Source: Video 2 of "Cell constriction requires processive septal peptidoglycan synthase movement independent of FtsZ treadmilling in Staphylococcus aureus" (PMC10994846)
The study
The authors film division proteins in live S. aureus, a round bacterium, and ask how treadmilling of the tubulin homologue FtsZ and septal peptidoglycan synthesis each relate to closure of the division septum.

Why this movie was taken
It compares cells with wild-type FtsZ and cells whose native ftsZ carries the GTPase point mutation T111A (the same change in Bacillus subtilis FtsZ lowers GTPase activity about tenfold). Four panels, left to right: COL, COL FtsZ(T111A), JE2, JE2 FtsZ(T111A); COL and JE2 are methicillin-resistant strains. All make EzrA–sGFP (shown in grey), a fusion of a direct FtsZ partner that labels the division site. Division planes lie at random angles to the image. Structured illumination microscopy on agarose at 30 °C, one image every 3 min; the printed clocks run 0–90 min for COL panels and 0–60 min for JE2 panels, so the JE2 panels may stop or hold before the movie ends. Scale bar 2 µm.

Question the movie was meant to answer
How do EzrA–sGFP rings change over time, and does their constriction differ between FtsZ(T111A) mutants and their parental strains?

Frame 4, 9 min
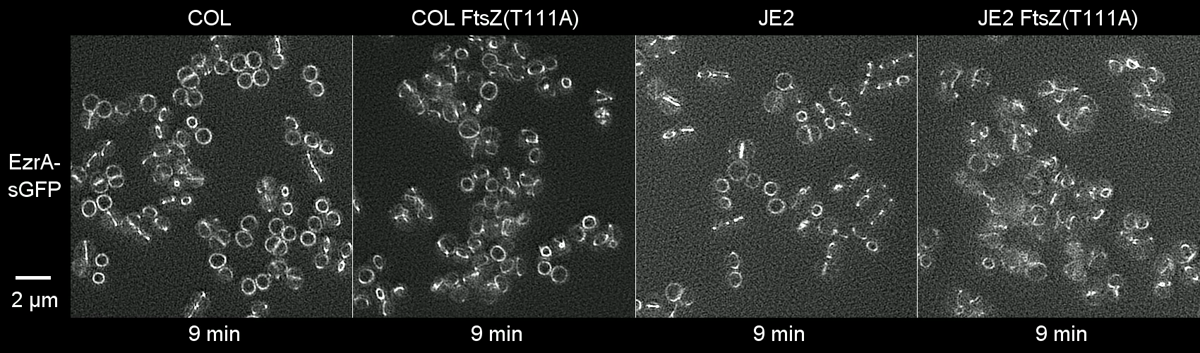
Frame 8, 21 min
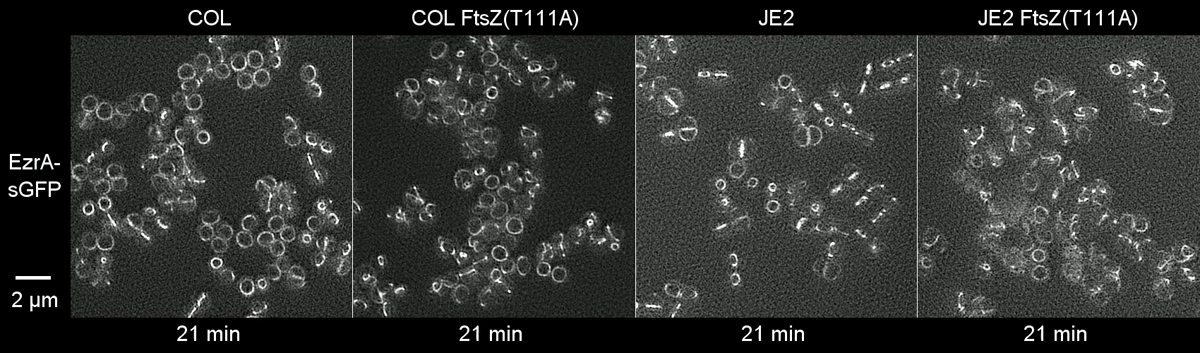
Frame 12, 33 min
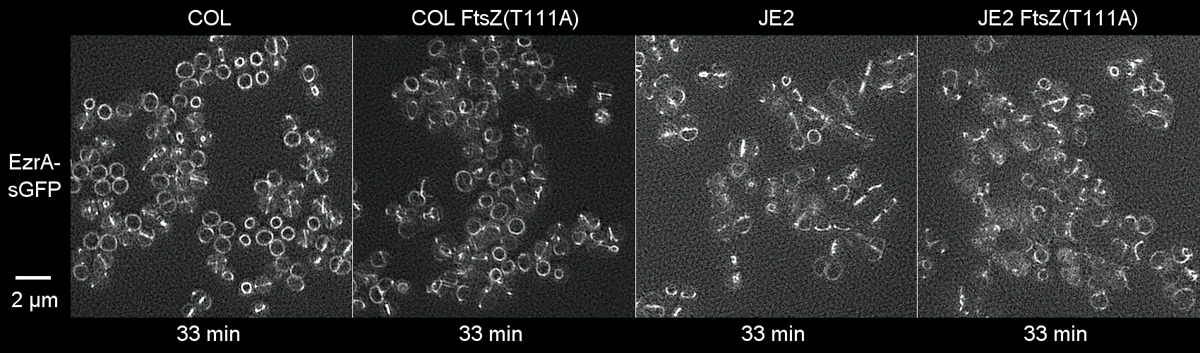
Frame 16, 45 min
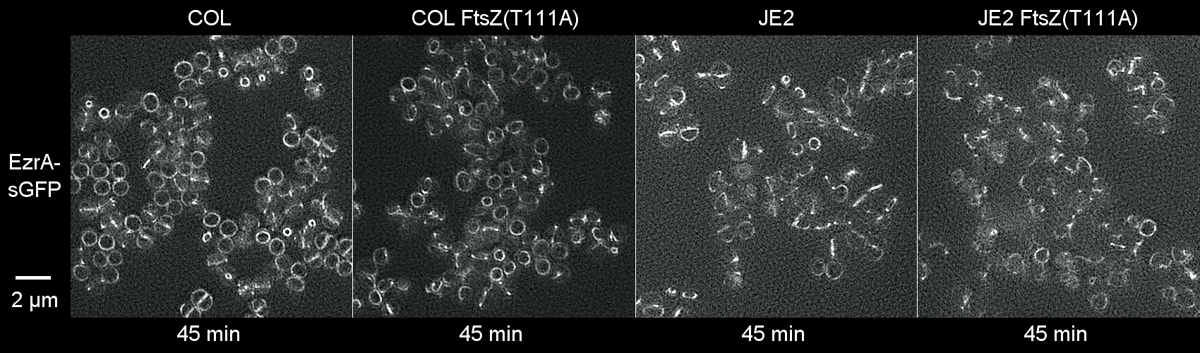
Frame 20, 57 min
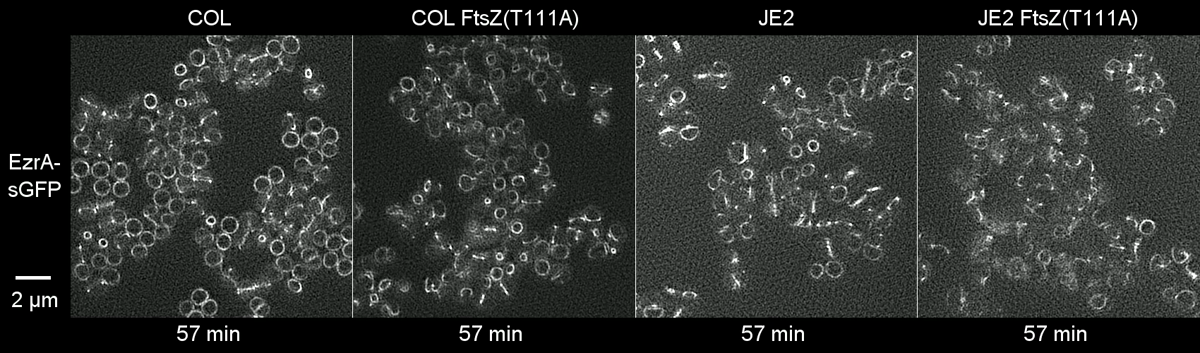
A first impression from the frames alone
Mutant ring narrows, then opens into a persistent C instead of closing. Seen: a faint wide EzrA circle becomes smaller and clearer up to about 24-30 min. From about 33 min one side is missing, and a C-shaped arc stays at nearly the same place until 60 min without becoming a spot. Established: a peptidoglycan septum should not reopen, and parental rings normally shrink to a point. Inference: the division machinery may be lost from one sector of a partly built septum, giving stalled or one-sided closure. Such a ring would be left out of the closure rates, so normal rates in successful rings could hide a failure class. Tilt or a daughter's new arc replacing the old ring are the main alternatives.

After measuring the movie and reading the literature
Mutant division ring becomes a shrinking open C
In one Staphylococcus cell with a sluggish FtsZ, the division ring narrows, loses signal on one side, and keeps shrinking as a C until filming stops; whether this is an open or spiral septum, which the authors already mention, or a tilted ring could not be decided.

What decides this case is missing: there is no z-stack and no membrane or wall label, so an open septum cannot be told from a tilted ring. What follows is one cell's sequence and two selected mutant arcs.

When a round bacterium divides, a ring of division proteins normally shrinks evenly to a point. In one JE2 FtsZ(T111A) cell, the ring narrows from about 820 to 550 nm between 18 and 33 min and looks complete at 30-33 min. From 36 min its east side is dark: the weakest octant falls below a quarter of the strongest for all nine remaining frames; an ellipse fit gives a milder gap. The remaining signal does not fade, and a neighbouring ring stays whole. The reader erred on one point: after a plateau the C continues inward, to about 364 nm at 60 min, where the panel freezes. Non-closure is not shown. Slow late constriction is not special either: one JE2 parental ring and one complete mutant ring also hardly shrink.

Lasting gaps appeared in 0 of 9 parental rings; one had a gap for at most three consecutive frames and closed. In COL FtsZ(T111A), another arc is open in 13 of 13 measured frames, narrows and curls into a hook, but it was already open when first measured, so the ring-to-C change remains a single case. Cells were chosen by eye, so no frequency follows, and other mutant rings beside it closed normally.

An open or spiral septum is my first choice, narrowly. Against it, the ring looked complete before the gap, and its apparent shape becomes more elliptical as the gap deepens, with the gap where a tilting ring would leave focus. An arc biases that fit, so it does not settle the matter. Loss of machinery from one sector, the reader's inference, is least supported.

The paper mentions spiralling septa in these mutants and cites this video. Its Methods state that rates came only from rings that completed closure, so the reader was right that such arcs fall outside the rate plot in Fig. 1c. Figures S1b and S4 show aberrant mutant septa.

The nearest independent result is FtsZ(G193D) in S. aureus, where one-sided septa grow into helices. What is left as new is one apparently complete ring preceding an open arc. A z-stack with membrane and wall labels, scoring every ring that starts to narrow, would decide.

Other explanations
1. Tilt or focal-depth artefact of a complete ring (about 38%). For: fitted axis ratio falls from 0.84 (apparent 32 degrees) at frame 11 to 0.40-0.45 (63-66 degrees) at frames 18-20, with a roughly vertical long axis and the gap on the east side, where a tilting ring would leave the focal plane; one JE2 parental ring has a transient gap at similar ellipticity (0.56) and still closes. Against: an ellipse fitted to an arc is biased towards a low axis ratio; a shrinking ring spans less depth, yet the gap deepens; frame 16 alone fits nearly round (0.89) with the gap present; parental gaps lasted at most 3 frames.
2. Loss of the divisome from one sector of a complete septum (about 8%). For: complete at frames 11-12, gapped afterwards. Against: no wall or membrane label; the remainder still narrows; 1 cell.
3. A daughter's new arc replacing the old ring (about 9%). For: faint larger curved tails at frames 16 and 19; neighbour ring (1038,212) is crossed by new lines from frame 13. Against: the C keeps the old ring's position and diameter without a jump, and 364-546 nm is small for a nascent ring.
4. General late slowing: JE2 ring (797,145) stays at about 500-546 nm in frames 14-21, and complete mutant ring (1041,256) does not shrink over frames 8-21. This may explain the plateau, so slowness is not specific to the C or to the mutant; it does not explain the gap.

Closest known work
PMC10994846 (opened; source): reports spiralling septa in FtsZ(T111A), citing this video. Same strain and movie; no ring-to-C sequence or failure count in the parts read.
PMC5013293 (opened; nearest independent paper): S. aureus FtsZ(G193D); EzrA and wall synthesis start on one side and progress into a helix instead of a constricting ring. Same species, EzrA marker and kind of septum; differs in allele, elongated cells, and asymmetry from the start rather than after a ring. It cites Addinall & Lutkenhaus 1996 on FtsZ spirals and arcs shaping septa in E. coli mutants (not opened).
PMC6760813 (opened): clpX cells at 30 °C show asymmetric septal ingrowth, at the extreme from one side (7% of phase 2 cells), not seen in wild type. Similar outcome, different gene, fixed images.
PMC8079713, PMC10994842 (opened): no match for T111A or spiral. PMC12272431 (opened): review; matches concern treadmilling only.
Left as new: in one cell, an apparently complete ring preceding the open arc.

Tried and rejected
An automatic annulus tracker picked up clock digits and missed the target ring, so it is not used for counts or rates. The ellipse fit was meant to test tilt but is biased by the gap and does not decide. The other candidate (1038,212) gaps only mildly (0.31-0.55) and is overlaid by new lines, so it is not the described ring. Bleaching, global defocus and the frozen tail do not explain the gap. No mutant-versus-parent frequency was obtained.

